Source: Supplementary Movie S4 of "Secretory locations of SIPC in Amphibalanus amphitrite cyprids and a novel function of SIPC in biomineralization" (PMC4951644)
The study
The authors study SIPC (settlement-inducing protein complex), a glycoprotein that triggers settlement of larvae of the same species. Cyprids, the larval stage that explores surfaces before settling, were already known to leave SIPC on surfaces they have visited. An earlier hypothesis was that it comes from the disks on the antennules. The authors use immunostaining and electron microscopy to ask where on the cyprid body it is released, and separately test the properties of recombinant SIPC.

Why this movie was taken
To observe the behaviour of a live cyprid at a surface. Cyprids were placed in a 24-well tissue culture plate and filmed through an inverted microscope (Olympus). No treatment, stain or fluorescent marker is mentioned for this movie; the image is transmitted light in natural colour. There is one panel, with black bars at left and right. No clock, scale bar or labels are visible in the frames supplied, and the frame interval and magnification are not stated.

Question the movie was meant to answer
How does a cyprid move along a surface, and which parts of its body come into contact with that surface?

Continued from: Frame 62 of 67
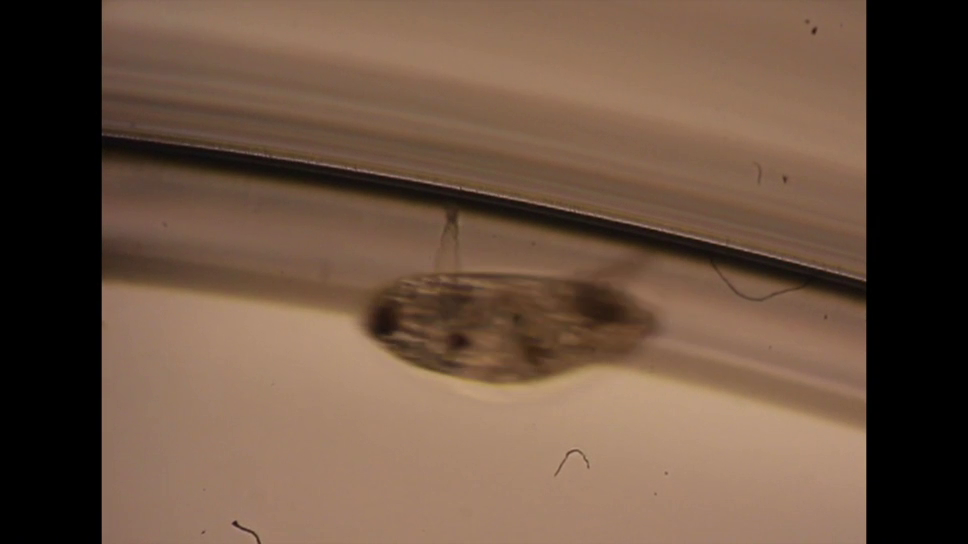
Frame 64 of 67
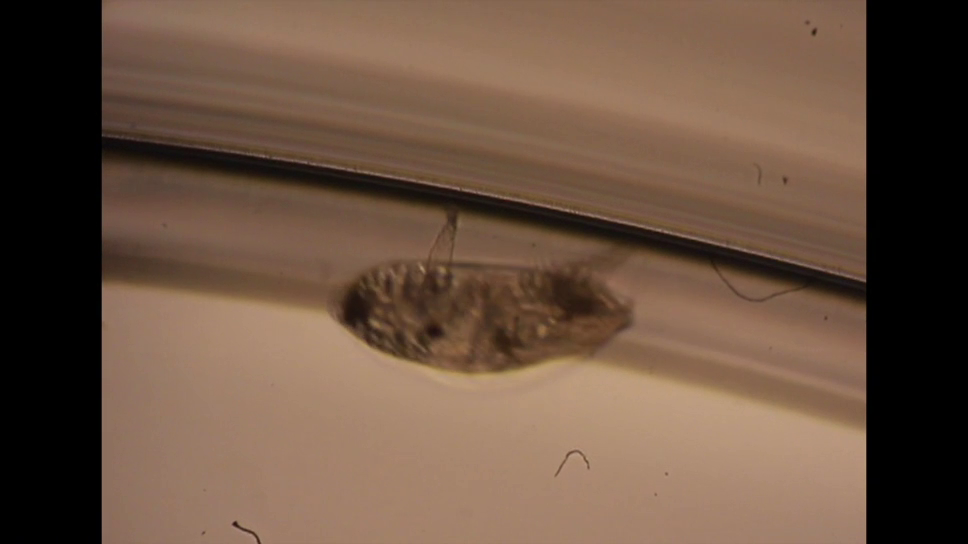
The cyprid glides on more slowly past the same foothold, covering about 6% and then 4% of its length in successive frames, against nearly 10% before. Internal structures streak less too, as expected if drag and the attached antennule are absorbing the thrust.

The antennular tip has not moved, while the visible base advances about a third as far as the carapace and the shaft swings past square with the wall. Its outline is now sharp: one transparent, tapering shaft with a dark tip and what looks like a joint just below it, so a single disc appears to hold the larva. The body still tilts by 12–14°, front farther from the wall, but the tilt has stopped growing and the pivot has given way to forward translation. In the last step the body also begins to rise toward the plastic and the exposed shaft starts to shorten, so the antennule is probably beginning to flex. The free antennule has not yet reached ahead.

Fine bristles emerge along the rear ventral margin as blur falls, beside the faint band that still travels with the body. This supports extended thoracic limbs with trailing setae, though contact remains unresolved.

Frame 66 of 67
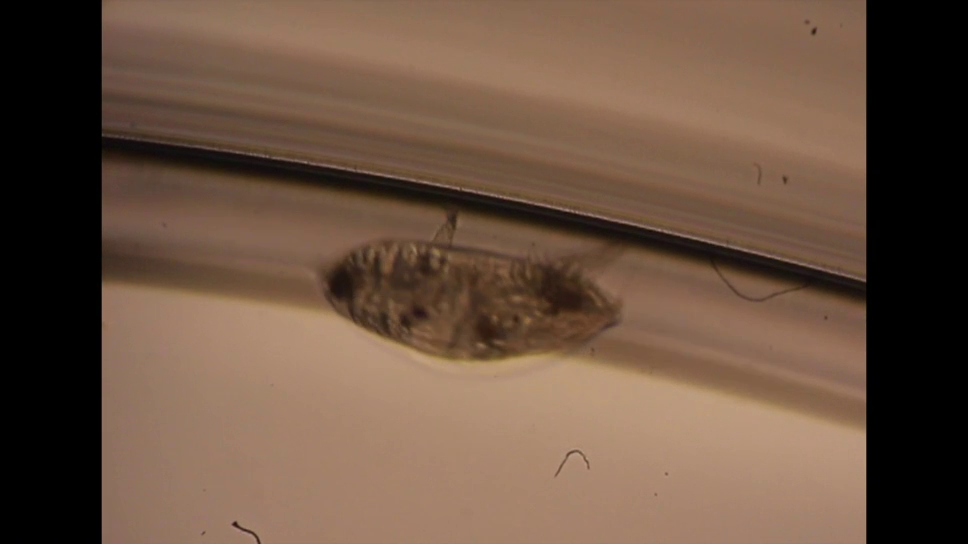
The cyprid draws its front end up toward its foothold as the forward glide fades, so translation gives way to a pull toward the wall. The body advances only about 3% of its length per step, while the front half rises toward the plastic much more than the tail. This swings the body from about 12° to 7° off parallel with the wall.

The antennular tip stays put, but the exposed shaft shortens by nearly a third, steadily across both steps, with little change in slant. Backward rotation alone would not shorten it so much, so antennular muscles are probably flexing the segments or withdrawing them into the carapace against the still-adhering disc. Out-of-plane tilt could contribute.

The thoracic bristles stand out more clearly, and the faint setal band still reaches close to the wall. The setae thus remain candidates for a second contact, but touching and SIPC transfer are not shown; neither is a new foothold.

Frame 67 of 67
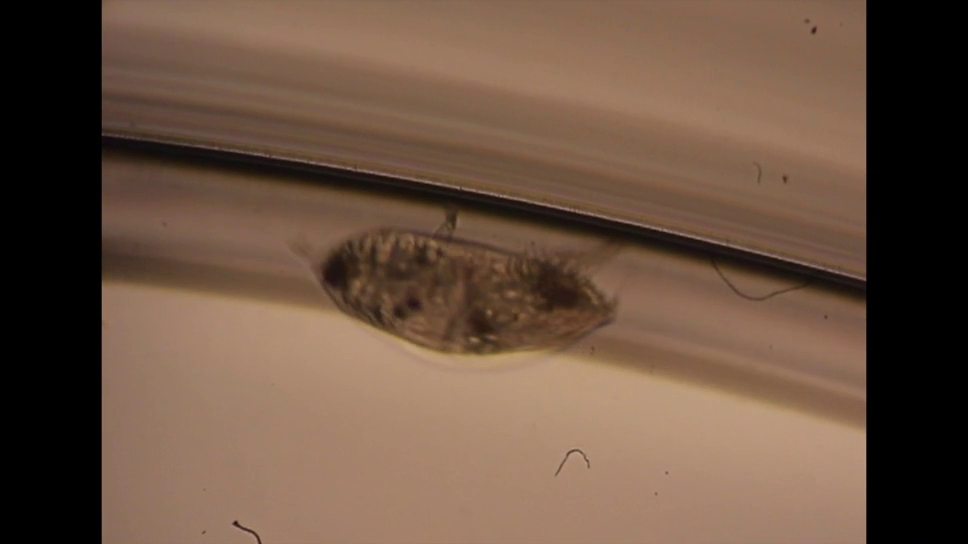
The cyprid appears to reach forward for its next foothold while it keeps pulling its front end up to the present one. A faint, blurred appendage now extends ahead of the carapace front and toward the wall, by roughly 15% of body length, where nothing comparable showed in the last frame. It is probably the antennule released at frame 58, swinging forward at last; its blur suggests fast movement. It stops short of the wall, so no new attachment is visible.

The glide has almost stopped: the body advances by only about 2% of its length, while the front of the carapace rises toward the plastic more than twice as far as the rear. The attached tip stays put, and the exposed shaft shortens by roughly another fifth, with a sharper kink partway along. That bend favours muscular flexion at a joint against an adhering disc, with less need to invoke out-of-plane tilt.

The thoracic bristles stay out and the setal band still nears the wall. The movie thus ends within a bipedal step: one antennule holds, the other appears to reach ahead, the setae are a plausible further contact, and SIPC transfer is untested.

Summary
The cyprid took most of one bipedal step along the well wall. Times are frame numbers because the frame interval is unknown.

In frames 1–57 it stayed near one patch on two footholds: a leading antennule ahead of the carapace, and a short forked appendage at mid-body, almost certainly the trailing antennule. The thoracic limbs beat or retracted several times (frames 7–10, 17–20, 49–51) without dislodging it. From about frame 28 the front tilted toward the wall, and from about frames 34–36 to 57 the ventral carapace just behind the leading antennule's base met the wall edge. At frame 58 the trailing antennule released and the larva lurched forward. Over frames 58–67 it advanced by roughly 0.6 body length past the fixed leading tip, the front first swinging away from the wall. From frame 64 the attached antennule shortened and drew the front back up. At frame 67 a faint appendage, probably the freed antennule, reached ahead. No new attachment was seen.

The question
The movie largely shows how a cyprid moves: one antennule holds, the other lets go, the body swings past the held tip, and the free one appears to reach ahead. Only the new attachment is missing. In another barnacle's cyprids, walking alternates the antennules, the attached one swinging like an inverted pendulum (PMC9254672).

Three parts reach the surface. The antennular tips are the best supported contacts, since the leading tip held through the surge. The anterior ventral carapace closes its gap with the wall in frames 34–57 and leaves when the step begins; this fits the movie's own legend, which says that the ventral area of the frontal horn holes could touch the surface, although the holes are not resolved here. The thoracic setae reach close to the wall in most of the movie. For carapace and setae, touch cannot be separated from overlap in projection, and SIPC is not visualised.

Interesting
1. The anterior carapace stays at the wall for over 20 frames before the step. The front of the body could therefore leave deposits between the two antennular footprints. I am confident about the closeness, moderately so about touch. Interference reflection or TIRF imaging would test contact; staining the tracked surface for SIPC would show whether deposits match carapace, antennular or setal paths.

2. The lurch coincides with release of the trailing antennule. The push may come from the leading antennule's muscles, stored tension or a limb beat. I am confident about the release, unsure about the power. High-speed side-view filming, with limbs immobilised in some larvae, would test it.

3. The thoracic limbs fold and re-extend while both antennules stay put. Any setal brushing could thus be controlled separately from adhesion, perhaps for sensing. I am fairly sure of the independent movement; contact and function are guesses.

